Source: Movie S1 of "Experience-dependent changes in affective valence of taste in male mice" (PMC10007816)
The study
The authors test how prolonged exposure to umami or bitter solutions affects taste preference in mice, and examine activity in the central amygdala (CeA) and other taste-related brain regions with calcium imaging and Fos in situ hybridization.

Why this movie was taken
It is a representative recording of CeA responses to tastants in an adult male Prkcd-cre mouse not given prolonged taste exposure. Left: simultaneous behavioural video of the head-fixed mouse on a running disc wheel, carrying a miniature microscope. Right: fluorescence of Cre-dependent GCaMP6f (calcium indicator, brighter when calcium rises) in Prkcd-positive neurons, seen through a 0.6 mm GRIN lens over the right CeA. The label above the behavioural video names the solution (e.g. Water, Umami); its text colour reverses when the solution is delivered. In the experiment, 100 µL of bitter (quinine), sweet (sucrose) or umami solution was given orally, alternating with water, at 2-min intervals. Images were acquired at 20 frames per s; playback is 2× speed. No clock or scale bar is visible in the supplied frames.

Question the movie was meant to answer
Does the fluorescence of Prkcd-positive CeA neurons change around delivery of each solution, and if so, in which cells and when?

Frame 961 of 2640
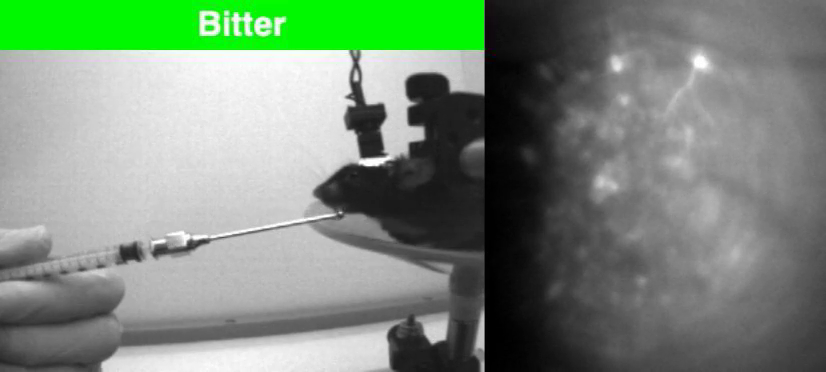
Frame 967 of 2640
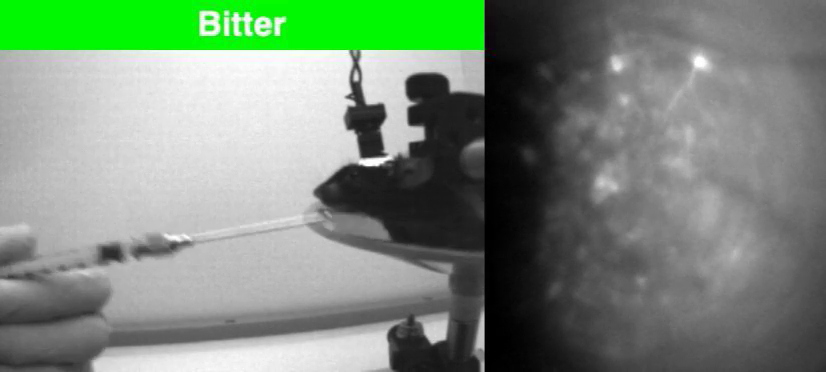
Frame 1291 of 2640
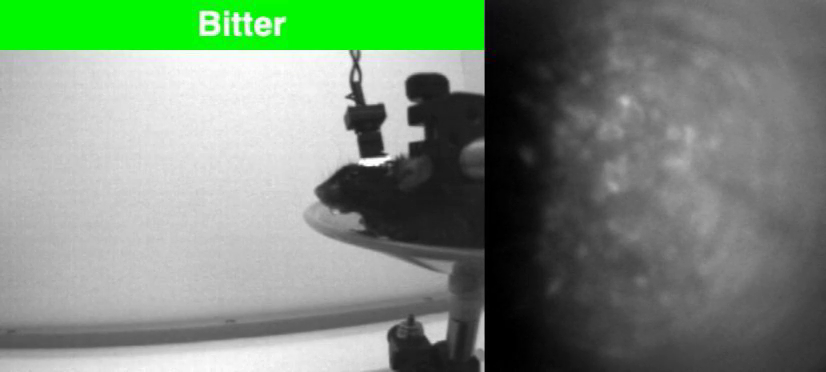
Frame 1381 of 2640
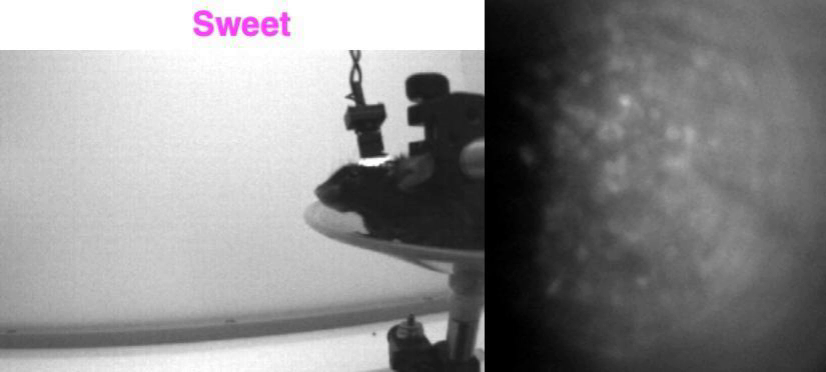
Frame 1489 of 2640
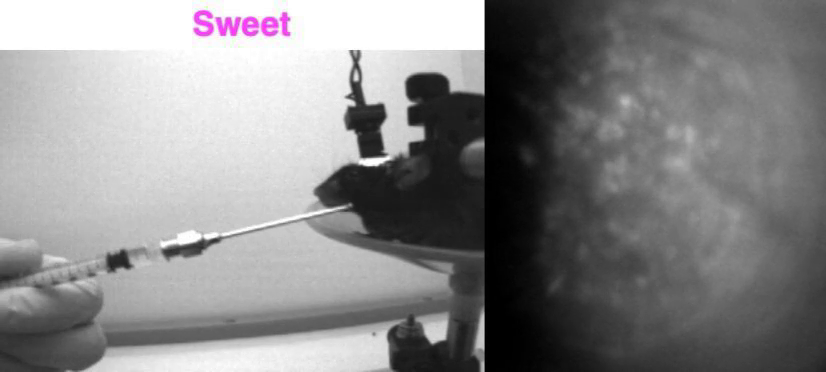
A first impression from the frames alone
The neuron with the strongest quinine-trial plateau also bursts with no stimulus, and before sucrose is expelled. Frames: soma and process light up about half a second after the quinine label reverses, and the soma stays bright for about 3 s after the needle leaves. A soma with the same position and branch shape fires near 1441 with no needle in view, and near 1536 with the needle in place but the stopper not advanced. It shows no distinct burst after umami. Inference: the cell is not a pure bitter detector. Bitter taste may prolong an otherwise brief, intrinsic or arousal-linked burst, so duration rather than peak might carry the taste difference. One trial cannot show this.

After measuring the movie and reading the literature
Bitter-responding amygdala cell also bursts without any taste
One mouse amygdala neuron that glowed for a long time after a single dose of bitter quinine also fired once while the mouse sat still with nothing near it, and once before a sweet solution was squeezed out, so it is not driven only by bitter taste.

What cannot be tested comes first. The idea that duration, not peak, carries the taste difference needs repeated trials and unclipped data. This movie holds one quinine trial of one cell, and the cell body is clipped at the top of the display through most of the plateau.

The events themselves are real. After quinine leaves the syringe the cell body rises within about 10-15 frames and stays above 5 noise units for 140 frames; the needle had been in view for some 90 frames without a response. The same cell fires once at 1441, with no needle and a motionless mouse, and once near 1536, needle in place, with the stopper not moving until after 1581. It shows no distinct umami event and a faint, sub-threshold one before water. Cell-body centres agree within about one pixel. Of 19 lines of equal shape around the cell body, only the left process lights in all three events. So 1 of 1 cell examined is not a pure bitter detector.

Two parts of the first reading change. The right process is bright around the quinine trial, absent at 1441 and weak at 1536. Late in the plateau the cell body stays lit while the left process is almost dark. A second overlapping source could do that, but the rest event's tail shows a similar split, so slower clearance in the cell body is enough. In the unclipped left process quinine is longer (70 plus 15 frames against 5 and 15 at 5 noise units) and also higher (21.7 against 7.7 and 15.4). At a looser threshold 5 of 18 control lines also stay bright with quinine, so only the stricter figure should be used.

Movement does not start the response: all four deliveries move the face alike, but only quinine raises this cell. Movement could still affect its length, because only quinine keeps the mouse moving beyond 100 frames.

Across the field long responses are not bitter-only (11 of 43 post-bitter events, 9 of 24 post-umami). Some pre-delivery event occurred in 5 of 11 long-quinine cells here and 0 of 4 in the Sst-cre movie.

The source paper states that some neurons responded before the tastant, and Figs 2, S4 and S5 plot long bitter responses and scattered earlier events. Longer bursts to bitter are known in rat parabrachial neurons. What is left is one cell showing both. The next step is the authors' raw traces for all three quinine and nine water trials.

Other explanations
Not mutually exclusive.
1. A second overlapping source adds to the late plateau (about 20%). For: at 1046-1061 the soma is +40 while the left process is 1.4 noise units and the right process remains lit; factorization gives a soma-plus-right-process component lasting to about 1180. Against: centre shift about 1 px, and the rest event shows the same split in its tail (1451: soma +14, left 0.7), as slower clearance in the soma would give. The 1536 tail shows it less (1546: +28, left 3.3).
2. Quinine-evoked grooming or aversive movement sets the duration (about 30%). For: 100-200 frames after the label, face motion remains 6.8 with bitter but is 1.6-2.1 with the others, and the soma is still +34 then. Against: at 200-300 frames motion is 6.5 but the soma only +7; outside the bitter response soma and motion do not correlate (r = -0.05). Quinine-specific mouth movements were not scored.
3. After-effect of quinine (about 15%): both clear bursts outside delivery come later in the movie. Rest samples with signal above 3 noise units: 0 of 69 before quinine, 3 of 19 (one event) before sweet, 0 of 52 after sweet, 0 of 75 in the umami segment. One event cannot decide.
4. Motion, splice or clipping artefact for the events themselves (under 3%).

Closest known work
Nearest: PMC10007816 (opened), the source paper. Same: pre-delivery responses stated; long bitter responses plotted. Left as new: only the link between the two within one cell.
PMC3790754 (opened, passages): rat parabrachial units; bitter-best neurons burst, and bursts are longer to bitter than to salty, sour and sweet. Differs: anaesthetized rat, spikes, upstream nucleus, no Prkcd identity.
PMC11723578 (opened, passages): mouse central amygdala cell imaging; food-excited cells more sustained than shock-excited ones. The passages found do not treat bitter or Prkcd cells.
PMC11033178 (opened, passages): rat central amygdala units change firing at approach to reward and follow licking. Differs: untyped cells, reward.
PMC13616905 (opened, passages): central amygdala DRD1 and DRD2 cells, sucrose and quinine; no resting-versus-quinine duration comparison found.

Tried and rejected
- Different cell in the brief bursts: rejected by soma centre, left process and 18 control lines.
- Splice or repeated frames: none inside trials. Motion: 0.3 px or less.
- Umami response of this cell: whole-field signal.
- Body movement as cause of the rest event: none, while the same measure rises at each needle approach.
- Long responses as a bitter-only property of the field: rejected. Events of 50 frames or more: bitter 11 of 43, umami 9 of 24, water 2 of 21, sweet 2 of 23; before delivery, 1 of 8 in bitter and 2 of 13 in sweet. One cell had a 195-frame event starting at 836, before quinine. Spots are local maxima, not separated cells, and umami includes whole-field glow.
- Left-process duration at 3 noise units: not clean, as 5 of 18 control lines cross it too.
- Peak against duration in the soma: clipped. Stopper tracking failed in the umami trial.

